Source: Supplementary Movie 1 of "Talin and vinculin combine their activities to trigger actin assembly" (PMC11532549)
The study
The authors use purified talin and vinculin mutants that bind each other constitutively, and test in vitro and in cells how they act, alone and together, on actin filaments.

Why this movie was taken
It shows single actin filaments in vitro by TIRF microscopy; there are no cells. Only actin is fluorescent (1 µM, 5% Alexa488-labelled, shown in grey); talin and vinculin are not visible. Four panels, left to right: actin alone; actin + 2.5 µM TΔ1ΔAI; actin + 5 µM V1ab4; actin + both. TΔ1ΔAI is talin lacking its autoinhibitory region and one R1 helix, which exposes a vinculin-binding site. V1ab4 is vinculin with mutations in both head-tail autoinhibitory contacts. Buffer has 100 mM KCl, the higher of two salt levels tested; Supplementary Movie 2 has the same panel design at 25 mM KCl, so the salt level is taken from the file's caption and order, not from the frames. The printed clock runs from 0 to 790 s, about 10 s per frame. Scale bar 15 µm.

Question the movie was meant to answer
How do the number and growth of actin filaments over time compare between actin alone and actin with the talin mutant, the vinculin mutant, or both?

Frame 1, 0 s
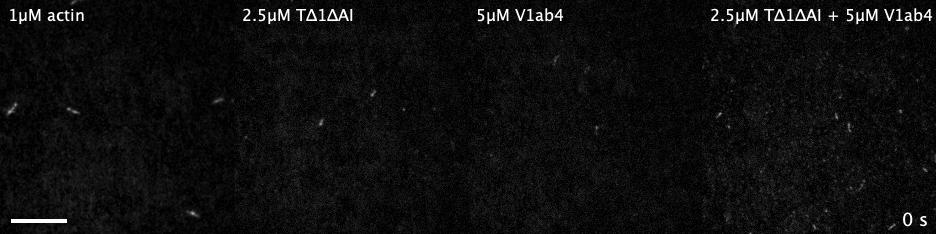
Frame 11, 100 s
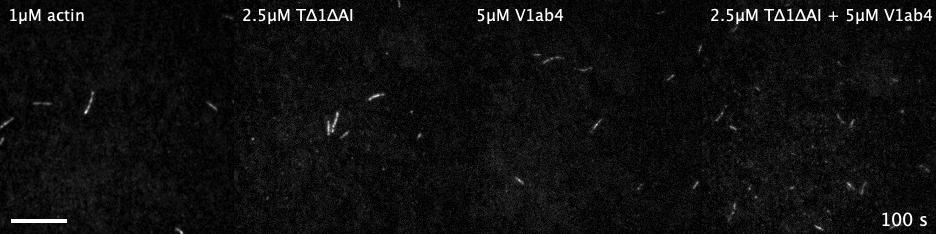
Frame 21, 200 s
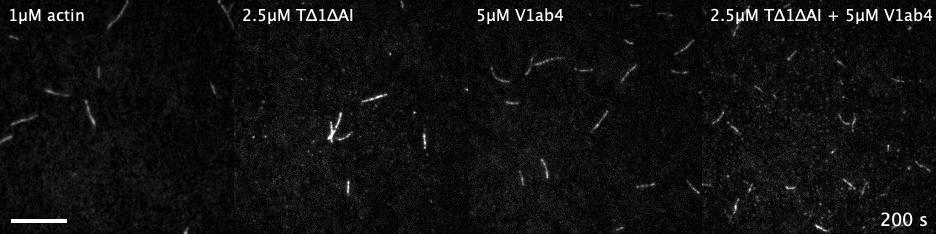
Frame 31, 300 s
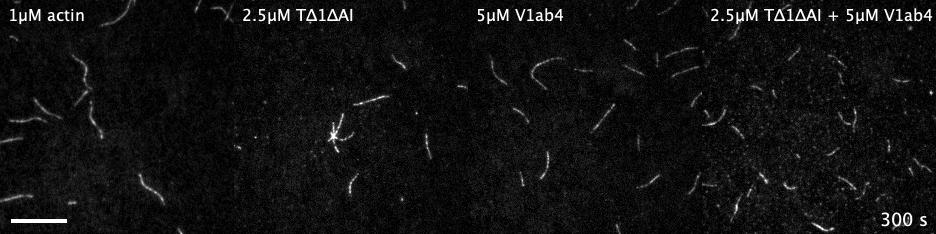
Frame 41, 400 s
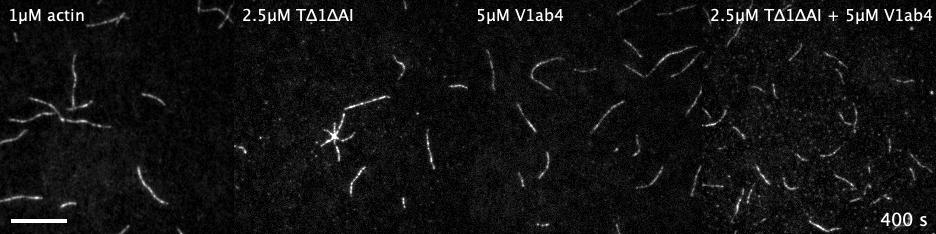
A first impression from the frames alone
More filaments that mostly grow slowly, with strong differences between neighbours. Seen: short filaments and dots are most numerous from the start, most rods lengthen by only about 1-2 µm per 100 s, a few hardly change, and at least one grows near the control rate. Neither mutant alone gives this combination. Inference: two activities may be coupled, seeding (or capture) and hindrance of the barbed end. The mixture of near-zero and full rates fits ends switching between blocked and free better than a uniform slow rate, but the average alone cannot decide. Established: isolated vinculin tail has been reported to affect both nucleation and capping, so talin binding may be exposing this activity in nearly full-length vinculin.

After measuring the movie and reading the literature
Talin plus vinculin: more filaments, slower growth
In the one field shown with both proteins there are about 2.5 times more actin filaments than with actin alone, and they grow unevenly but typically at about half speed, which the paper largely reports as seeding, temporary end-blocking and a lowered speed between pauses.

What cannot be tested here comes first. Talin and vinculin are invisible in this movie, there is one field per condition, and frames are 10 s apart. Mechanism is therefore inferred.

What is seen agrees with the first reader. With both proteins there are 51 filaments longer than 1 µm at 790 s, against 21, 11 and 19 in the other panels. The excess survives four thresholds and fills all four quadrants late on, less evenly at 400 s. At time zero it is weak, 5 against 4 for actin alone. Growth is slower: 17.2 against 26.9 nm/s per filament while growing, p=0.001. Neighbours differ: of 18 filaments followed for at least 200 s, 4 barely grow, 11 run at about half speed and 3 near full speed, whereas 5 of 5 with talin alone run at 24-32 nm/s. Unequal zoom is unlikely.

The interpretation is partly supported. One uniform slow speed is clearly rejected. Switching between blocked and free, the first reader's idea, explains most of the mixture: 6 of 14 growing filaments contain pause-like windows. But that test also flags 2 of 5 talin-alone filaments, and 2 of 14 grow steadily at half speed, which long pauses at full speed should almost never give. Long pauses plus a lowered speed fit better, yet miss the 3 near-control filaments. No simple two-state model fits all counts.

The paper covers nearly all of this. For this very movie it reports pauses with a half-time of 116 s and a lowered rate between pauses, with the same two possible causes. Vinculin alone inhibiting elongation is in Fig. 1D, seeded and spontaneous bulk assays in Fig. 2, nucleation, capture and release in Fig. 4 and Movie 7. A referee raised a leaky capper.

One mismatch remains. The text treats 100 mM KCl as capping only and leaves filament number uncounted; pyrene shows no stimulation there. This field nevertheless holds about 2.5 times more filaments than actin alone. The two repeats of the excess are at 25 mM KCl, so they do not confirm it at 100 mM. Surface capture or chamber variation could explain it, or more ends growing slowly could leave bulk mass unchanged. Replicate fields, filaments counted after growth in solution, and faster imaging would decide. Earlier vinculin-tail papers could not be opened. The finding is real, but mostly already in the source paper.

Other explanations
1) Only long on/off blocking at full rate (first reader's preference): about 30%. For: 6 of 14 growing filaments show pause-like windows, 3 of 18 run near control rate, medians within model range. Against: 2 of 14 steady half-rate filaments (0 expected), Fig. 3F. The earlier window histogram (18% above 22 nm/s against 34% predicted) also disagrees.
2) Uniform slow growth only: below 5%; counts above contradict it. Thus the first reader's first refutation test is not met.
3) Capture, or chamber-to-chamber variation, rather than nucleation for the 100 mM excess: about 40%. For: one field; pyrene shows no stimulation at 75-100 mM KCl, so the second refutation test is partly met for number; Fig. 4C shows capture. Against: same excess in two low-salt movies. Equal bulk mass with slower ends could still allow more filaments (inference; pyrene used 2.5 µM actin).
4) Monomer depletion or sequestration: about 5-10%; slow already early, sequestration untested.
5) Unequal zoom: about 3%.
6) Surface friction adding pauses: about 10%; pause-like windows also occur with talin alone (2 of 5) by my test.

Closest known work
PMC11532549 (source, opened): nearest. Same movie, same seeding, pauses and lowered rate; what is left is a filament count at 100 mM KCl (one field) and the shape of the rate mixture.
PMC12757075 (opened): V1ab4 with alpha-catenin and VASP; V1ab4 inhibits barbed-end growth at 100 mM KCl and the three-protein nucleation persists there; no talin.
PMC3635976 (opened): simulation of vinculin tail on actin, summarising earlier capping and nucleation reports; no talin, no filament imaging.
PMC2906333 and PMC2781601: tried, not in the open collection; known only as cited.
PMC7384861: seen in search, not opened.

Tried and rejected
My first draft said several filaments grew nearly straight at half rate and that this made long full-rate pauses unlikely (15%). The added track-level test supports only 2 of 14 strictly steady filaments, so the claim is narrowed and that rival raised. Uniform slow rate rejected. Unequal zoom not supported. Fixed-pattern comparison uninformative. First kymographs were display-saturated and were redone. Rate statistics for Movies 2 and 3 not used. Tracks favour isolated, long-lived filaments; model noise (0.35 µm) was chosen, not fitted. Vinculin-alone stop-and-go was seen by eye but tracking is poor there (7 tracks, 2 with large residuals).

